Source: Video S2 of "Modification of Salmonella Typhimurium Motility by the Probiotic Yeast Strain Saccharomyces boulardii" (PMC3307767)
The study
The authors infect human colonic T84 cells with Salmonella enterica serovar Typhimurium, film the bacteria by time-lapse video microscopy with or without yeast, track individual bacteria by hand (MTrackJ, ImageJ) to measure speed and track linearity, and compare motility with invasion of the cells.

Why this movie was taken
It is the condition without yeast: Salmonella (wild-type strain SL1344, grown without shaking) added alone to exponentially growing, sub-confluent T84 cells, recorded 60 min after infection. Sub-confluent cells were used because bacteria could not be tracked on confluent monolayers. Single-panel phase contrast, 40× objective, inverted microscope, 37 °C; no fluorescent marker. Only bacteria in the focal plane were tracked. There are 161 frames and no printed clock. The interval for this file is not stated: the methods say below 0.1 s, a related figure legend says 0.1 s. Scale bar 10 µm.

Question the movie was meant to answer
How do the bacteria move around T84 cells when no yeast is present, in speed and in path shape?

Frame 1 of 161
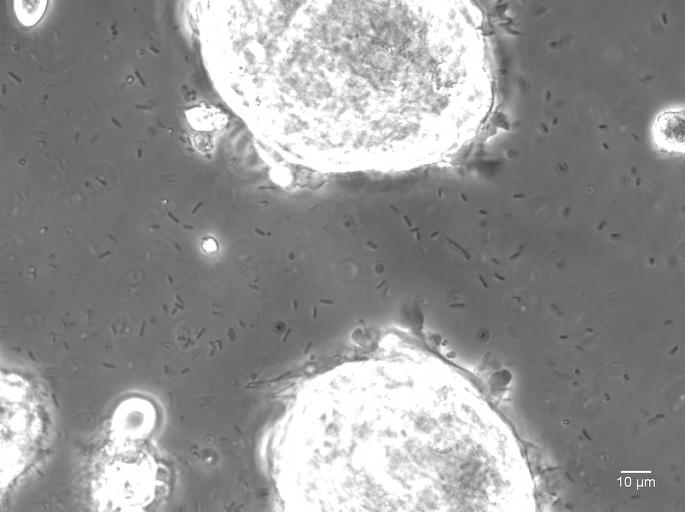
The system is a swimming pathogen meeting its host epithelium. T84 colonic cells grow here in compact, thick islands, the larger ones nearly 100 µm across and so probably many cells each, with thin ragged protrusions at their margins. Around them, an hour after infection, many *Salmonella* remain outside the host cells as rods about 2–4 µm long. A few longer forms, one near 10 µm, are probably dividing or unseparated cells.

From other work, *Salmonella* swims with several flagella turned by ion-driven motors. Counterclockwise rotation bundles them for a run, and phosphorylated CheY promotes the clockwise switching that causes a tumble. Near a surface, drag tends to keep swimmers there and bend their paths, which raises the chance of touching a cell that the SPI-1 secretion system can then invade. The movie asks how fast and how straight the bacteria travel without yeast.

At this moment the bacteria are dispersed through the open medium, with no common orientation and no obvious massing at the island edges. Sharp rods lie in the focal plane, while blurred, ringed ones are probably above or below it, so the population occupies depth. One still frame cannot separate swimmers from drifting or attached cells, and invasion cannot be judged within the thick islands.

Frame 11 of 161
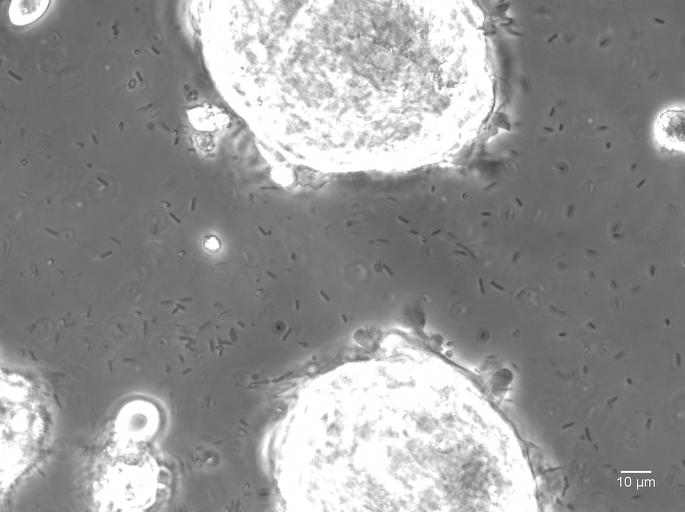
The *Salmonella* population separates into swimmers and cells that hardly move, which one still frame could not show. One rod crosses the gap between the islands from frame 4 to 11, advancing about 6 µm per interval along its own long axis for 42 µm with almost no turn. That steady, axis-aligned path is what a flagellar bundle pushing from behind produces, and the mixed directions of other cells argue against bulk flow. Meanwhile several isolated rods keep both their place and their angle, so they are probably stuck to the substrate.

A third behaviour lies between these. Rods in a loose group in the gap turn from frame to frame while shifting only a fraction of a micrometre. A few touching ones swing between V-shaped and nearly linear arrangements while remaining together, through weak contact, flagellar entanglement, incomplete separation, or simply thermal jostling of close neighbours.

Blurred rods nearby change continually, so some swimmers also leave the focal plane, which shortens the tracks that can be followed. The T84 islands hardly change, and invasion remains unresolved.

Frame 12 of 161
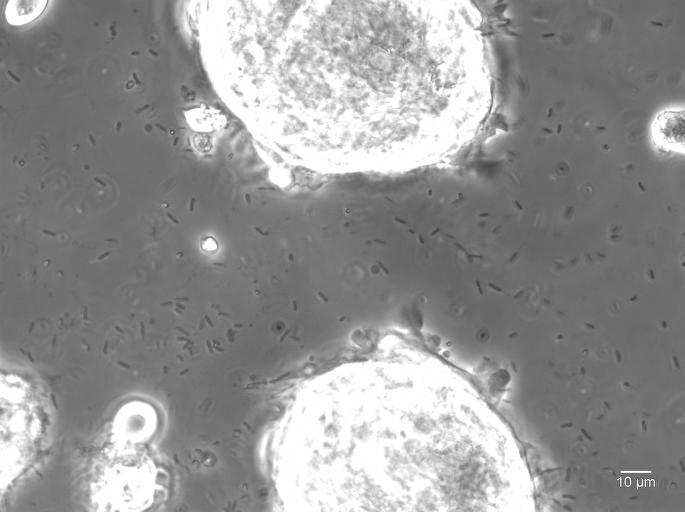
Over this single interval, many *Salmonella* only turn while one keeps swimming. The rod crossing the gap advances about 5 µm along its axis, passing the end of the long, curved form. At the stated 0.1 s this is about 50 µm/s, within the 25–55 µm/s known for flagellar propulsion of this species [PMC3406100]. Most other sharp rods move only by the small shift shared with the islands, so that displacement is not swimming.

Turning without travel is clearest in the same gap. Where one cell had shown as a compact refractile spot, probably a rod seen end-on, a rod now lies lengthwise in nearly the same place. This fits a body tipping down, whether pivoting on a held pole, reorienting by its flagella, or turned by thermal motion, which reorients a body this small easily.

A faint rod below the small rounded body sharpens slightly without moving, so it is more likely a slow cell settling into focus than a swimmer arriving. The T84 islands show no response, as expected over one interval.

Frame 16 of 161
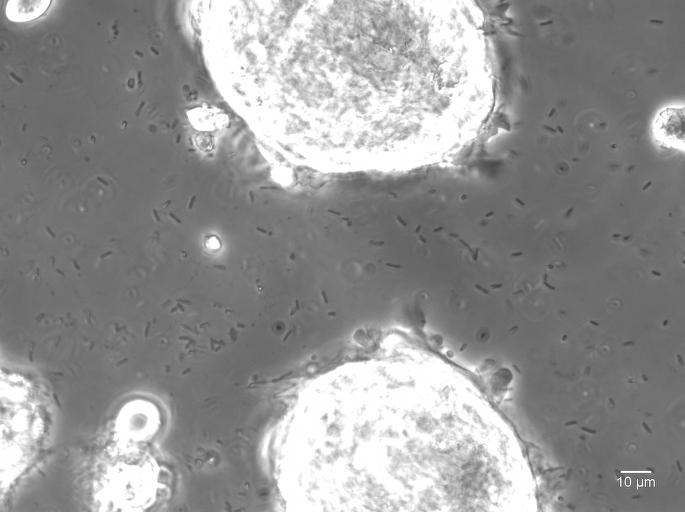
Two *Salmonella* swim fast and straight over these four intervals while others only turn. From frame 13 to 16 one rod runs beneath the upper island toward its bulging margin, covering about 11, 11 and 8 µm in successive intervals, always pointing along its path. The swimmer already crossing the gap continues away at about 6 µm per interval. The two cells differ nearly twofold in speed, so propulsion varies between individuals.

The faster run would be 80–110 µm/s at 0.1 s, well above the 25–55 µm/s expected [PMC3406100]. Each step is seen in consecutive frames, so mistaken identity is unlikely; the true interval is probably longer than 0.1 s, and speeds here are safest as distance per interval.

In the gap, a steeply inclined rod holds its angle for two intervals, then lies nearly level in the next, about 2 µm away. So large a turn in one interval fits a tumble or release from a contact better than thermal motion, though replacement is possible. Other rods stay put and only change tilt. T84 cells show no visible response.

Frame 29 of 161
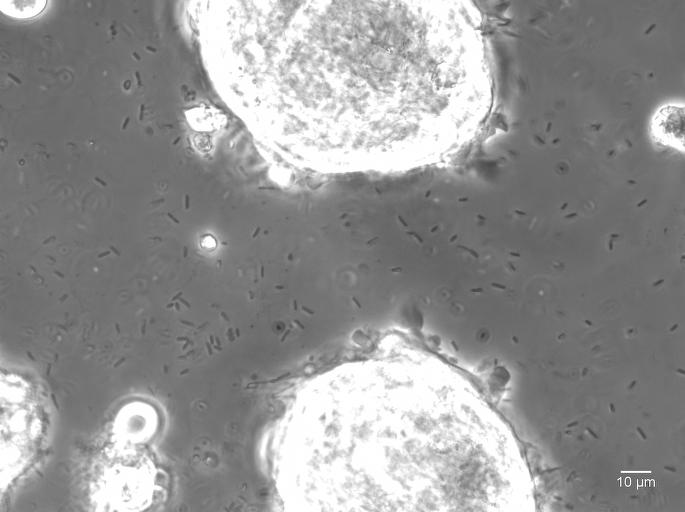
Most *Salmonella* in view wander and turn slowly while a few stay fixed and others swim through. Over these 13 intervals (nominally 1.3 s), a loose group between the lower island and the small rounded body keeps most of its members together. Three rods there form a Y that changes neither shape nor place, so they are stuck to the substrate, whereas the rods beside them keep changing tilt and several end up nearly parallel. Wandering rods shift only about 2 µm in this time, so neighbours can stay together without being linked.

Just below the small body, a level rod foreshortens to a bright spot by frames 25–26 and tilts again by frame 29, as a cell does when it tips on end and back. Farther from the islands, a blurred partner beside a fixed rod sharpens by frame 23 and remains; it was there before, so it settled into focus rather than swimming in.

The T84 margin is active too. Beside the refractile bulge on the upper island, a thin scalloped skirt begins to crumple by frame 29, probably membrane retraction or blebbing; nothing here shows a cause.

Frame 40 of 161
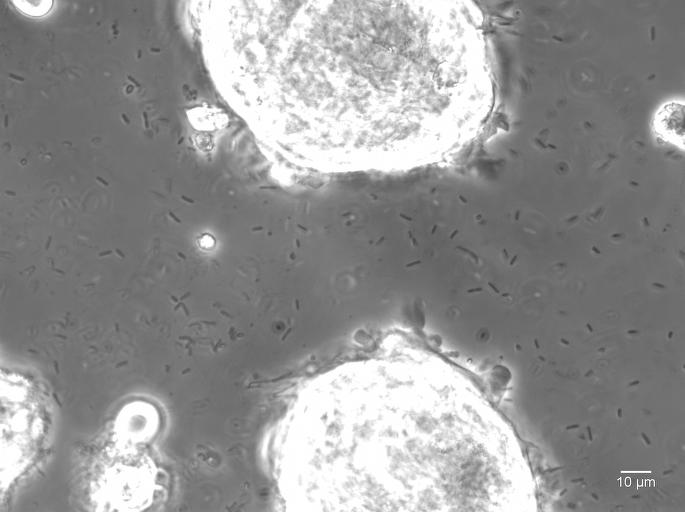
Crowded *Salmonella* keep rearranging while attached neighbours do not move. In the group between the lower island and the small rounded body, several rods meet near one point but spread from a bunched arrangement into a star, then a clear X by frame 38. Just beyond them, the near-parallel rods lose that alignment by frame 33 and form an irregular tangle, while the Y-shaped trio beside it keeps its exact form. The alignment was therefore transient, arguing against rigid side-by-side attachment; flexible links or flagellar entanglement are possible, but thermal jostling of close, unlinked rods would look much the same.

Closer to the lower island, two rods stay near their positions while adjacent ones disappear, probably by swimming off or out of focus.

A rounded cell at the field's edge shifts about 3 µm, opposite to its earlier, smaller movement, so it is probably rocking on a loose attachment rather than being carried by steady flow. On the upper island the refractile bulge becomes lobed and the thin skirt beside it shrinks, so the T84 margin continues to remodel; whether bacteria provoke this cannot be told.

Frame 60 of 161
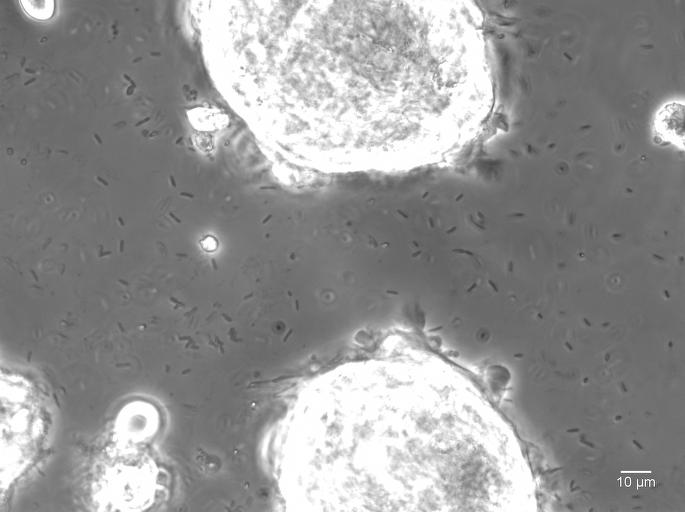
*Salmonella* remain split into an attached fraction and a free one, while the T84 margin visibly remodels. Over these 20 intervals (nominally 2 s), several rods near the small rounded body, beside the lower island and at the upper island's margin stay exactly in place and at the same angle. Elsewhere rods are replaced by swimmers moving across or through the focal plane. From frame 46 to 53 one swims about 34 µm from beside the upper island toward the lower one, nearly 5 µm per interval and almost straight.

Beside the small rounded body, a cell seems to stand on end and then lie down. A dot there becomes strongly refractile by frame 47, and by frame 57 a rod lies close by, as expected of a tipping bacterium, though a swimmer may have replaced it. The X in the nearby group has folded back into a compact bundle, so its opening was reversible.

On the upper island the bulge loses its compact outline, and a second rounded lobe swells beside it by frame 60. This resembles a bleb forming; a ruffle or a stressed cell could look similar, and infection as its cause is unproven.

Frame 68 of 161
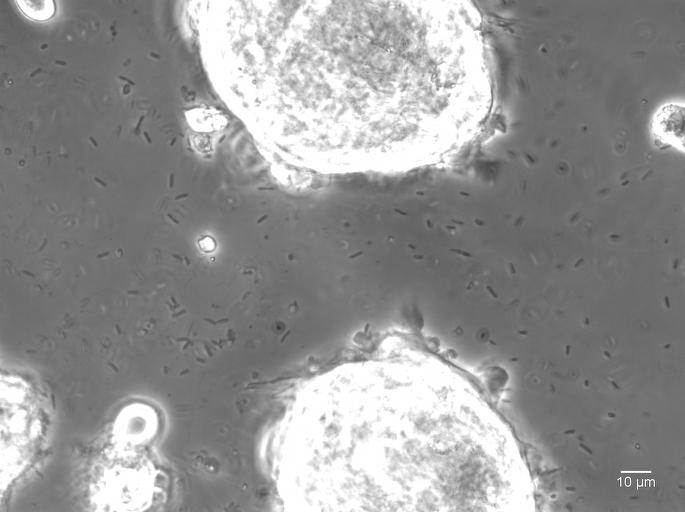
Some slow *Salmonella* turn out of the plane as well as within it. Beside the small rounded body, the rod that had seemed to lie down shortens by frame 63 and is a compact dot from frame 64 to 68, as expected of a cell rising back on end. The gradual shortening in place makes replacement by a swimmer less likely here. A pole-held cell could do this, but so could an unattached rod turned by thermal motion, which would also gain little ground in eight intervals (nominally 0.8 s).

A little farther out, a second rod keeps its position but becomes a refractile ring by frames 67–68, while the L-shaped pair beside it settles into a nearly level rod, one partner having aligned or left. That remaining rod does not turn at all, and neither does another fixed rod nearby: cells that are firmly attached hold their angle as well as their place. The folded bundle reopens by frame 64 and ends with a rod lying across it.

Slow cells contribute almost no net travel, whereas many free rods are again replaced. The new lobe on the upper T84 island rounds up further; its cause is unresolved.

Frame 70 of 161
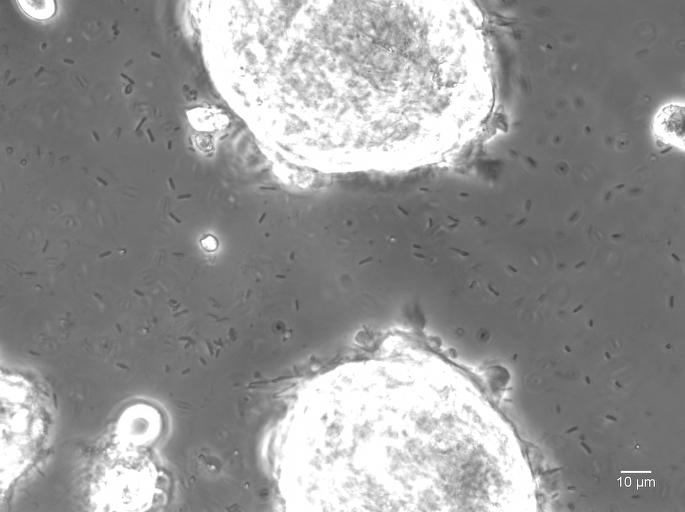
One *Salmonella* makes a short run while others reorient in place, over two intervals (nominally 0.2 s). Between the small rounded body and the lower island, a swimmer sharpens as it heads away from the body, along its own axis, covering about 4 and then 6 µm. At 0.1 s that is roughly 45–60 µm/s, near the top of the usual range; a longer interval would bring it nearer the middle. It seems to have risen or sunk into the focal plane as it swam, so in-plane tracks catch only part of a run.

Nearby, a rod steepens from about 30° to 60° without travelling, and a refractile spot becomes a lengthwise rod, probably tipping down. Another rod shifts about 3–4 µm largely across its axis, which a simple run would not produce; drift or replacement is possible.

The dot beneath the small body fades, so that cell, seen end-on until now, may have tilted or moved out of focus. T84 cells show no visible response over so short a time.

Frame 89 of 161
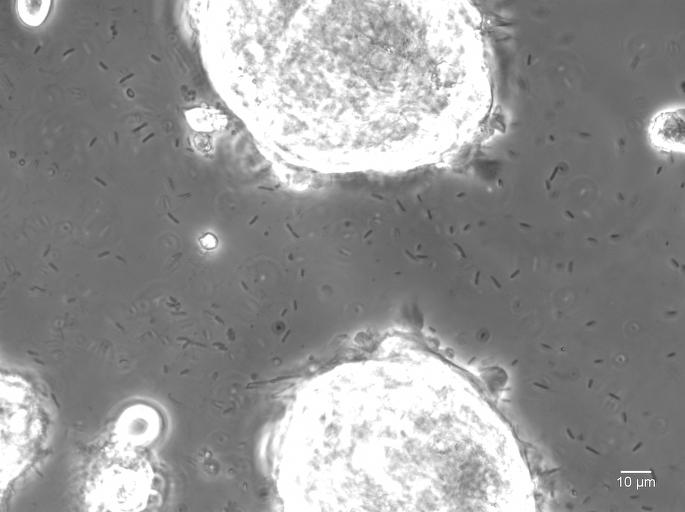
Swimmers cross the field while pairs of *Salmonella* turn about each other. The rod heading away from the small rounded body keeps going until frame 76 at about 5 µm per interval on a straight path, and another covers about 36 µm past the lower island from frame 82 to 89 at the same rate.

Contact need not prevent swimming. A clump of several rods tumbles along the upper island's margin, covering roughly 15 and then 9 µm in successive three-interval steps, slows beside the island from frame 78, and is out of view by frame 83. Keeping its members together over such a distance favours true linkage, by unseparated division or flagella; adhesion to the island cannot be inferred.

Between that island and the rounded cell opposite it, two rods form a V by frame 76, then open almost end to end by frames 86–89 without leaving their place. Beyond them, a short rod becomes a compact spot by frame 73 and lies lengthwise again from frame 83. Pole-held pivoting or thermal turning would both look like this.

T84 margins keep changing: the second lobe on the upper island brightens and a small bead on the lower island rounds up.

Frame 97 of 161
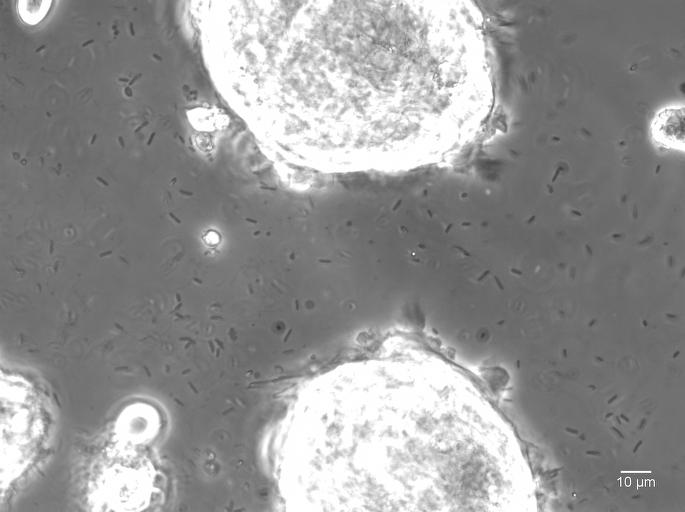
Some *Salmonella* run while most turn slowly over these eight intervals (nominally 0.8 s). From frame 93 to 97 one rod swims about 28 µm in a straight line toward the flank of the lower island, nearly 7 µm per interval, so that unbiased swimming alone can bring a cell to the host margin; earlier work found no directed bias toward T84 cells [PMC8012381].

Between the small rounded body and the upper island, one rod turns from one tilt through level by frame 92 and slightly beyond, with little net travel. It has drifted over a few micrometres during the movie so far, as an unattached cell does, so thermal turning explains it better than a motor working against a tether.

In the gap, the V-shaped group gains an intense spot by frame 92 that persists to frame 97, probably one member standing on end. The folded bundle opens again into a jagged star, and part of the neighbouring tangle now holds steep, near-parallel rods, so these contacts remain flexible.

The T84 bulges change only slightly.

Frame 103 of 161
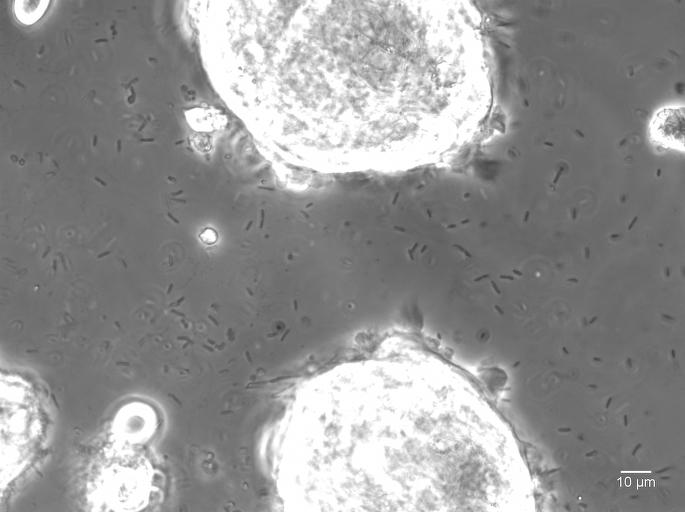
The crowded *Salmonella* keep turning and touching without travelling over these six intervals (nominally 0.6 s). In the tangle between the lower island and the small rounded body, two steep rods open into an angle, stand parallel again by frame 100, and are folded nearly level by frames 101–103. Beside them the Y-shaped trio does not change, so the movement belongs to loose cells and not to the attached ones. Turns this large within a few intervals suggest that flagellar torque may contribute, although slow rods elsewhere turn by about 15° per interval with no sign of swimming, so collisions and thermal motion are not excluded. In the neighbouring star, the upper rod reverses its tilt only in the last interval.

Between the small rounded body and the upper island, rods differ in number, position and angle in almost every frame, probably because swimmers are passing through.

The intense spot in the gap has gone by frame 99, leaving a V of lengthwise rods, as expected if its end-on member tipped down. The T84 margins change only slightly.

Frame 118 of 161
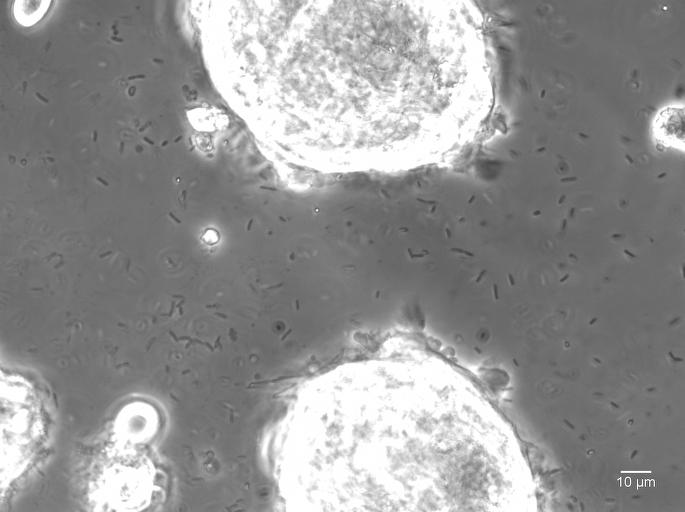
Swimming *Salmonella* differ widely in speed over these 15 intervals (nominally 1.5 s). Beyond the upper island a slow one enters from the field's edge and advances about 1.3 µm per interval on a nearly straight path to frame 118, its body wobbling from one tilt to the other. Such directed travel is active, because a diffusing rod would wander, and wobbling of the long axis around a smooth path is known for this strain [PMC8012381]. From frame 112 to 118 another swims 56 µm in the open medium at about 9 µm per interval, seven times faster.

Nearer the upper island, a tilted rod touching a blurred partner swings over until nearly level by frame 118, with its contact end roughly in place, as expected of a pole-held pivot.

Between the lower island and the small rounded body, rods line up at frame 118 in a zigzag chain. Its middle is the fixed Y-shaped trio; one end is a separate rod sliding past, and the other is loose rods lying well apart at frames 114 and 116. The chain is therefore chance contact, not unseparated daughters.

A rounded bleb on the lower T84 island's flank flattens; its cause is unresolved.

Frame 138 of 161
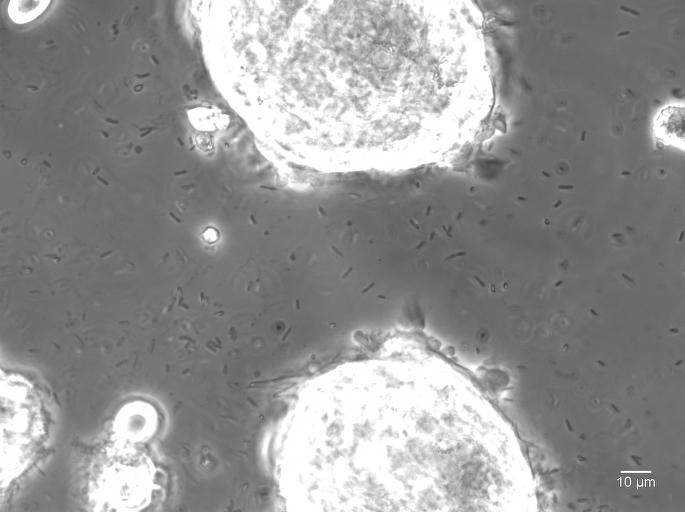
Loose *Salmonella* tip on end while attached ones stay fixed, over 20 intervals (nominally 2 s). Between the small rounded body and the lower island, one of two full-length rods narrows to an intense spot at frames 135–137, standing on end, and by frame 138 is a steep, ringed rod. Its neighbour stays lengthwise but shortens and rings, tilting or leaving focus. Cells turned by thermal motion would do this, as would cells held by one pole. Beside the small rounded body, another rod swings gradually through upright to the opposite tilt with little travel.

The zigzag chain comes apart within one interval: the rod at one end moves off at frame 119 and the loose rods at the other shuffle into short, steep pieces, leaving only the Y-shaped trio unchanged. The L-shaped group in the gap is two separate rods by frame 121, so it too was a brief contact.

The slow swimmer beyond the upper island continues its wobbling advance to about frame 129. One rod at the upper island's margin keeps its place and angle throughout, a candidate for adhesion. The flattened bleb on the lower T84 island sinks further.

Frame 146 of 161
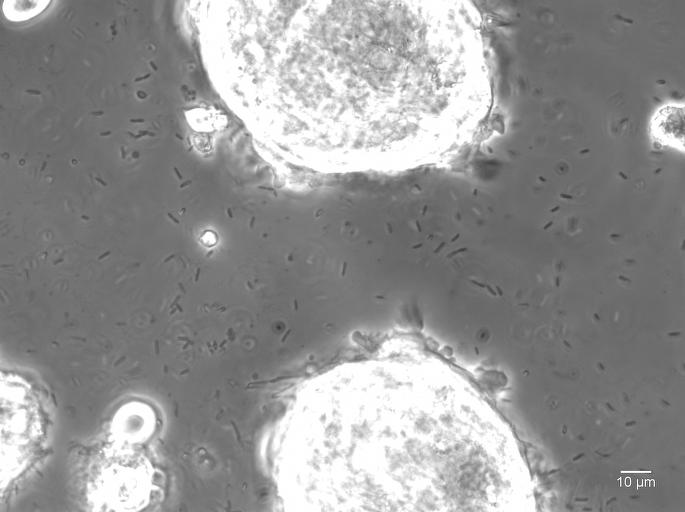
Slow *Salmonella* tip up and back down within these eight intervals (nominally 0.8 s). Between the small rounded body and the upper island, a lengthwise rod shortens by frame 139, is a ringed spot at frames 141–142, and lies lengthwise again in almost the same place by frame 145. Returning to one spot makes replacement by a swimmer less likely. This is the cell that turned here earlier, and its slow wandering over several micrometres since then shows that no pole is firmly held, so the tipping is probably thermal.

Between the small body and the lower island, the rod that had stood on end lies steep and moves off about 7 µm along its own axis by frame 146, so it too was free and probably swims weakly. Its former neighbour tips to a bright spot at frame 145.

In the middle of the gap, another rod holds its tilt to frame 143, then swings steeper by frame 145 without travelling; its neighbour is gone by frame 141, probably having swum away.

The rod at the upper island's margin stays put, still an adhesion candidate. The T84 margins change only slightly.

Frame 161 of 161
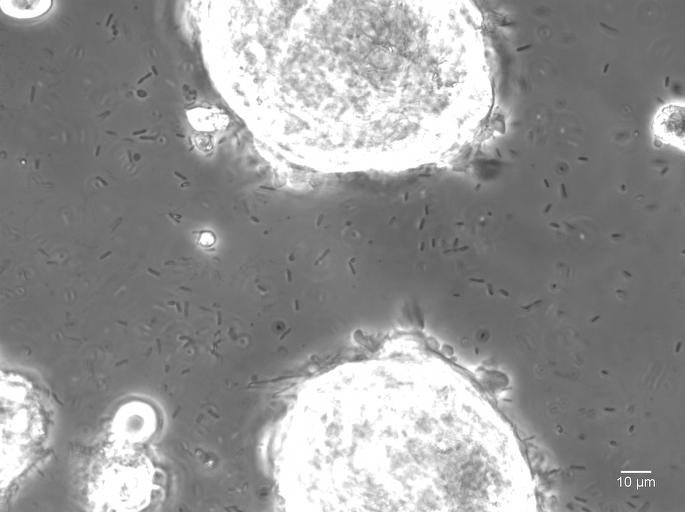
A long *Salmonella* swims through the crowd beside the T84 cells. About 7–8 µm long, two body lengths, and so probably a dividing doublet, it passes between the rounded cell and the lower island, crosses the tangle at frames 152–154 and is well beyond it by frame 159, advancing about 4.7 µm per interval on a gently curving path. Lying across the tangle, it makes the loose rods look like one slanting chain at frame 153; once it leaves they are short steep pieces again by frame 156 and a jagged line by frame 161. In other work, motile doublets swim straighter than single cells and bind host cells better [PMC9325389].

A shorter rod swims about 3.8 µm per interval from open medium toward the same crowd, arriving by frame 157. The Y-shaped trio does not move, and the neighbouring bundle loosens into rods standing apart by frame 156, so its contacts were not permanent.

The rod at the upper island's margin never leaves its place. Without yeast, then, swimmers of very different speed coexist with slow wanderers and a few attached cells, a mixture that average speed would hide. The T84 bulges continue to subside, too briefly to judge invasion, which takes minutes in other work.

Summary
*Salmonella* without yeast forms a mixed population around T84 islands, with three classes. Free swimmers cross the field on nearly straight, axis-aligned paths throughout, for example at frames 4–16, 13–18, 67–76, 112–118 and 147–159. Many more rods turn and wander, shifting only 2–3 µm in about 20 frames. A few, including one at the upper island's margin and a Y-shaped trio between the lower island and the small rounded body, hold both place and angle throughout. Because attached rods do not turn and turning rods slowly wander, most pivoting and tipping on end is probably thermal rotation of unattached cells, not pole-held tethering. Rods in the crowd there meet and part; two apparent chains (118 and 153) were chance alignments, the second made by a long swimmer passing across.

The T84 islands keep their overall shape, but their margins remodel. A bulge on the upper island becomes lobed from about frame 29, a second lobe swells beside it by frame 60, and a bleb on the lower island's flank flattens from about frame 110. None can be attributed to infection.

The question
The movie answers in part. Thirty-one runs of at least five frames can be followed from frame to frame. Their median advance is about 4 µm per frame, ranging from 1 to nearly 12, so individuals differ about tenfold. At 0.1 s this is about 40 µm/s, with the fastest above 100, beyond the 25–55 µm/s known for this species [PMC3406100]. The wandering rods also spread faster per frame than the roughly 0.2 µm²/s expected of non-flagellated cells [PMC8012381]. Both suggest an interval nearer 0.2–0.3 s, giving typical runs of about 15–20 µm/s.

Paths are straight: net distance is about 0.99 of path length, though following only smooth runs favours straight ones and misses sharp turns. Focus loss ends many runs, so mean speed and linearity of the whole population remain unmeasured. Without the yeast condition this movie cannot show a yeast effect, and invasion is unresolved.

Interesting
1. Most slow rods may be non-swimming cells in thermal motion (for example frames 138–146). A non-flagellated strain filmed by the same authors also turns and wanders, with spread growing over time in the same way, though less per frame at an unknown interval. I am confident of the wandering, less that it is wholly passive. Compare wild type, motor-dead *motAB* and non-flagellated cells at one known interval.

2. A long, probably dividing cell swims well (147–159), and a clump of several rods travels together along an island margin (69–80). Doublets swim straighter in other work [PMC9325389]. I am confident of both movements, not of what joins the clump. Membrane and flagellar dyes, with tracking by cell length, would test whether joined cells explore differently.

3. T84 margins carry bulges that change shape (compare 29 with 70, and 103 with 161). They could be blebs, stressed cells or ruffles. I am confident of the change, less of its identity. From other work, blebs usually take tens of seconds, again fitting a longer interval. Recover the timestamps and film actin-labelled T84 cells uninfected, with wild type, and with a SPI-1 mutant.

